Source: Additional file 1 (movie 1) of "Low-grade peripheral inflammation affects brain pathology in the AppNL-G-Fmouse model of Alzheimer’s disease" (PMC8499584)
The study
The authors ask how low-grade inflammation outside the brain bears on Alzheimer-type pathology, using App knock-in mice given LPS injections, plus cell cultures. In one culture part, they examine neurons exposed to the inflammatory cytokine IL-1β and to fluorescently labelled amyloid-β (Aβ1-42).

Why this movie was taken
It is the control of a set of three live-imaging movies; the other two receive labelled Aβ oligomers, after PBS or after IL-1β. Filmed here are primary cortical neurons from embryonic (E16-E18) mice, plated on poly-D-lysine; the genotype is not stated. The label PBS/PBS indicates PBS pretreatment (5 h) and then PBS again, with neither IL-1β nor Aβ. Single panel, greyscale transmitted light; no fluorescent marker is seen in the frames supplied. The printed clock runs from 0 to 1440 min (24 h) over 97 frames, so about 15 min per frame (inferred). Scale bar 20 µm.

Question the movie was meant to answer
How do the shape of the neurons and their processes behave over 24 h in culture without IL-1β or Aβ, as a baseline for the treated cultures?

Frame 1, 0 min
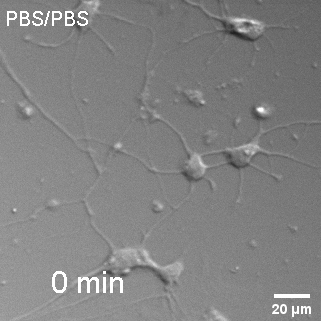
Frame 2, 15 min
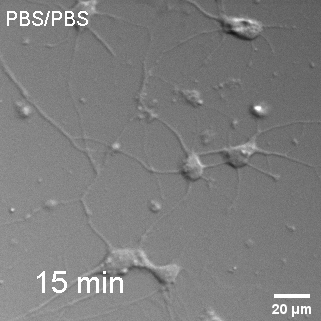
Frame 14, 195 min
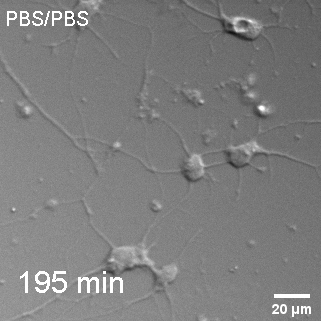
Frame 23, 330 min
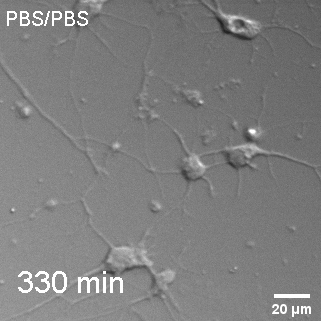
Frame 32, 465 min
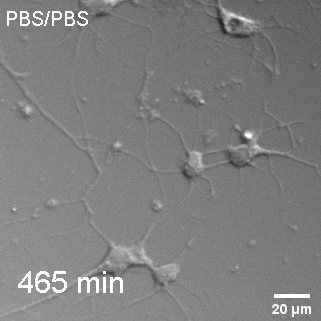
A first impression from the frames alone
Rounded body moves inward along a neurite that keeps extending outward beyond it. Frames: the body travels about 14 µm toward the soma, mostly between 225 and 330 min, while the granular clump and the faint patch nearby stay in place. From about 285 min a thin neurite is visible on the far side of the body and lengthens away from the soma (frames 20-25). Whole-process retraction would carry the tip inward too, so opposite movement of body and tip fits a load carried rearward on the process surface, as with beads coupled to actin retrograde flow (established in growth cones). That coupling is inference. It would give neurons a way to gather dead-cell material, in a control with no cytokine or Aβ.

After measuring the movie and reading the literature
A stuck body moves inward as neurite grows
In one control neuron a round body stuck to a short process was carried about 13-15 µm to the cell body, past a branch point that did not move, while a new thin strand grew briefly outward from where the body had been; why it moved was not tested.

What drives the movement cannot be tested with these movies: there is no cytoskeletal label, inhibitor, depth series or fast imaging. What can be said is about movement, and mainly about one event.

In a control culture of young mouse cortical neurons, a rounded body about 10 µm across sits for nearly four hours on a short process. Between 225 and 315 min it moves 12.7 µm toward the soma, and 15 µm by 405 min, in steps of up to 4.45 µm against a median of 0.73 µm before. Drift is below one pixel and nearby debris stays put. A side-branch point between body and soma lies at the same place before, after and at the end, so the process is not being reeled in as a whole. A thin strand, absent before the body left, appears beyond it. In frames 20-23 its tip advances about 4 µm outward while the body moves inward. The strand was not visible during the body's first step, and it soon shortens again. The observation is therefore confirmed, but the outward growth is brief.

In the IL-1β/Aβ movie a small labelled particle, still for at least ten frames, moves 8.9 µm inward in one interval, while an untouched neighbour stays. The process later extends well beyond the old site. However, in the frame of the jump the process was short. That event therefore fits pull-back followed by regrowth at least as well, and counts only as a partial repeat. In the PBS/Aβ movie, none of three bodies on processes did this, though one crept 5.8 µm. In all, one of eight bodies checked shows the full pattern.

Rearward carriage of an attached load by flow remains the likeliest reading, at about even odds. Surface loads moving rearward are known from beads on growth cones and viruses on filopodia; microtubules also flow to the soma at a similar rate. A stub that shortens while a neighbouring filament grows is the main rival, at about one in three. A living crawling cell is less likely but possible, since the body flattens on the soma at the end.

The passages read in the paper, its live-imaging figure (Fig 9) and the supplement's text do not report this; Fig 8 is unrelated. What is left as new is modest: one cell-sized body carried to the soma of one cortical neuron past a fixed branch point. Imaging every ten seconds with actin and membrane labels would separate the readings.

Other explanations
(1) Pull-back and regrowth, about 33%: the stub holding the body shortens to the fixed junction, and another unresolved filament grows out. For: no strand at f17, the movie 3 jump with a short process, and 0.56 µm pixels. Against: strand and body diverge together in f20-23 in movie 1.
(2) Living rounded cell moving along the process, about 12%. For: about 10 µm wide, wanders about 5 µm in f54-60, flattens in f88-97. Against: still for nearly 4 h before, no process of its own seen.
(3) Far strand from another neuron, about 4%. Against: first seen next to the body with its free end moving away. For: a faint line comes down from above at f6.
(4) Drift, focus or medium flow, about 1%. Against: junction and debris are still. The late flattening could be a focus change.
(5) Shortening of the whole process: rejected by the fixed junction.

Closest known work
Nearest: PMC3765355 (opened): apCAM-coated beads on Aplysia growth cones couple to retrograde actin flow and move rearward. Same: a surface load moves rearward on a neuron. Differs: coated beads, growth cone, short distances and seconds. Left as new: one roughly 10 µm body carried 13-15 µm to the soma of a mammalian cortical neuron, past a fixed branch point, with a strand growing the other way; mechanism unknown.
PMC2518865 (opened): papillomavirus particles travel along filopodia of HeLa cells to the cell body, actin dependent, 2.2 µm/min. Not neurons.
PMC5299216 (opened): poly-lysine beads on fibroblast lamellipodia move rearward by actin turnover.
PMC9635824 (opened): microtubule array in neurites flows to the soma at 0.53 µm/min. Internal, no load.
PMC6275320 (opened): review; beads and branch points on axons move forward together, unlike here.
PMC3312890 (opened): astrocytes gather dead cells; 21 of 26 neurons touched by dead cells died. Here 1 neuron still looks intact about 17 h after the body reached it.
PMC6946565 (abstract only): N-cadherin microspheres and actin flow.
Ten searches; no closer paper was returned.

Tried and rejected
Dynamic-programming tracing of the strand: threshold too high, missed strands visible by eye, discarded. Junction template matching: failed under the body, replaced by branch-ridge position. Second small body in movie 1: y=120 to about 146 at the soma over f1-81, but the tracker may swap features and the strand beyond it predates the move; not counted as a repeat. Automatic green-spot linking: 16 of 111 (movie 2) and 3 of 79 (movie 3) tracks shift over 5 µm, many probably spot growth or link swaps; it missed the movie 3 jump, so it is not used. Three other particles on processes in movies 2 and 3 moved 0.8-0.9 µm net (B, C, E), and A moved 5.8 µm. F in movie 3 shows a 6 µm excursion and return, probably a feature swap. My earlier statement that the movie 3 tip extended while the particle jumped is withdrawn. Uptake into the cell: not testable.

